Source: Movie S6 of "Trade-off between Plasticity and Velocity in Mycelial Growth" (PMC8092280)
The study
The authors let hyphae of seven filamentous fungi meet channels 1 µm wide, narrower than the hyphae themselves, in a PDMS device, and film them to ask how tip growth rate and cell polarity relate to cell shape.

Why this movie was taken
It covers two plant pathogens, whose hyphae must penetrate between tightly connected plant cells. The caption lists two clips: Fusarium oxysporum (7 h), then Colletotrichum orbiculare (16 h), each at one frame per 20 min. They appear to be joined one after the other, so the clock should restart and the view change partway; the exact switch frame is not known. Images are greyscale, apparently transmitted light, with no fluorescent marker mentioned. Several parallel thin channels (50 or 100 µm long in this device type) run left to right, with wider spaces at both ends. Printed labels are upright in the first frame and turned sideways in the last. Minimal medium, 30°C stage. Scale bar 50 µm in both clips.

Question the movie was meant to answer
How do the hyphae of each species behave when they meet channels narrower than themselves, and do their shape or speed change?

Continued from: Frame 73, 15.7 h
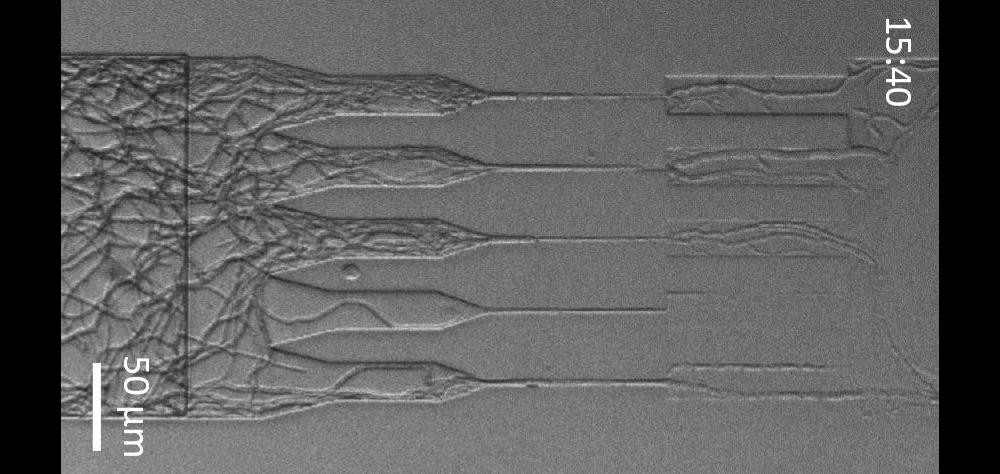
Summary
Both fungi grow as walled hyphae: vesicles delivered to the apex build new wall while turgor extends it, and branching sets up new growing tips.

Fusarium approached the 50 µm channels at about 1–1.6 µm/min, with the third hypha at its neck by 01:20. Inside, its tips slowed to roughly 0.2–0.6 µm/min; a lateral branch in the fourth channel pushed a lodged particle about 7 µm forward before passing it. Three tips had emerged by 04:20 and the fourth hypha by 06:20. Beyond the exits, hyphae regained roughly normal width at once and, by about 07:00, speeds of 1.1–1.4 µm/min.

Colletotrichum, on a restarted clock, explored its inlet along winding paths at 0.6–0.9 µm/min. Its main hypha entered the third 100 µm channel by 04:00 and the top hypha followed by 06:00; both crept inside at about 0.2–0.6 µm/min while branches crowded the third funnel's taper, and emerged by 08:00 and 08:20. The second and fifth hyphae arrived later and crossed in about an hour at 1.6–1.7 µm/min. Released tips extended at 0.9–2 µm/min. From 10:20 the colony mainly branched into leftover space. A fifth hypha entered the fourth channel near 13:00, reached about 40 µm by 14:20 and stalled.

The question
The movie answers this largely. Both species enter channels narrower than their hyphae, stay polarised and resume hyphal shape: Fusarium at 04:20–07:20, Colletotrichum at 08:00–10:20. Width must fall inside, but the hyphae there are too poorly resolved to measure; another study of Fusarium oxysporum in 1 µm channels found a reduced hyphal diameter and weaker chitin and glucan staining inside (PMC12345142).

Fusarium slows in the channel, then recovers. Colletotrichum varies: two early hyphae slow, two later ones keep their speed, and one stops partway. None waits long at the neck, and no appressorium is evident. Neither species shows swollen, depolarised growth on exit, which was reported for some of the other fungi tested in this device (PMC8262946).

Few hyphae, 20 min intervals, shared channels and different channel lengths limit the comparison. Fronts inside are read from wall contrast, which also varies with focus. There is no wide-channel control, so neither branching nor speed changes can be firmly attributed to confinement.

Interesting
1. Colletotrichum's transit speed seems to follow the tip's speed before entry. The early third and top hyphae, growing at up to about 1 µm/min, slowed; the later second and fifth, already at 1.4–1.8 µm/min, did not. A larger mycelium may supply more vesicles or turgor. Approach angle is a weaker explanation, because the slow third tip also followed its wall in. Confidence is low to moderate, with two cases each. Timing entry from colonies of different size, with a labelled Spitzenkörper, would test this.

2. Second tips appear near several exits, including Fusarium's third (05:00) and Colletotrichum's fifth (09:20) and second (09:40). Fusarium's third funnel held one hypha at its neck, so that hypha branched; elsewhere channel sharing could look the same. Release may widen or split the growth zone. Confidence is moderate for the pattern and low for the cause. Fast imaging of labelled vesicles and membrane, with one hypha per channel and wide-channel controls, would separate these.

3. Older Colletotrichum hyphae bow sideways after tips meet walls (02:00–03:00, 10:00 and 11:20), suggesting thrust buckles flexible wall. Confidence is moderate; flow or loose anchoring could contribute. Force-sensing pillars and stiffness measurements in both species would test whether buckling limits force at the neck.

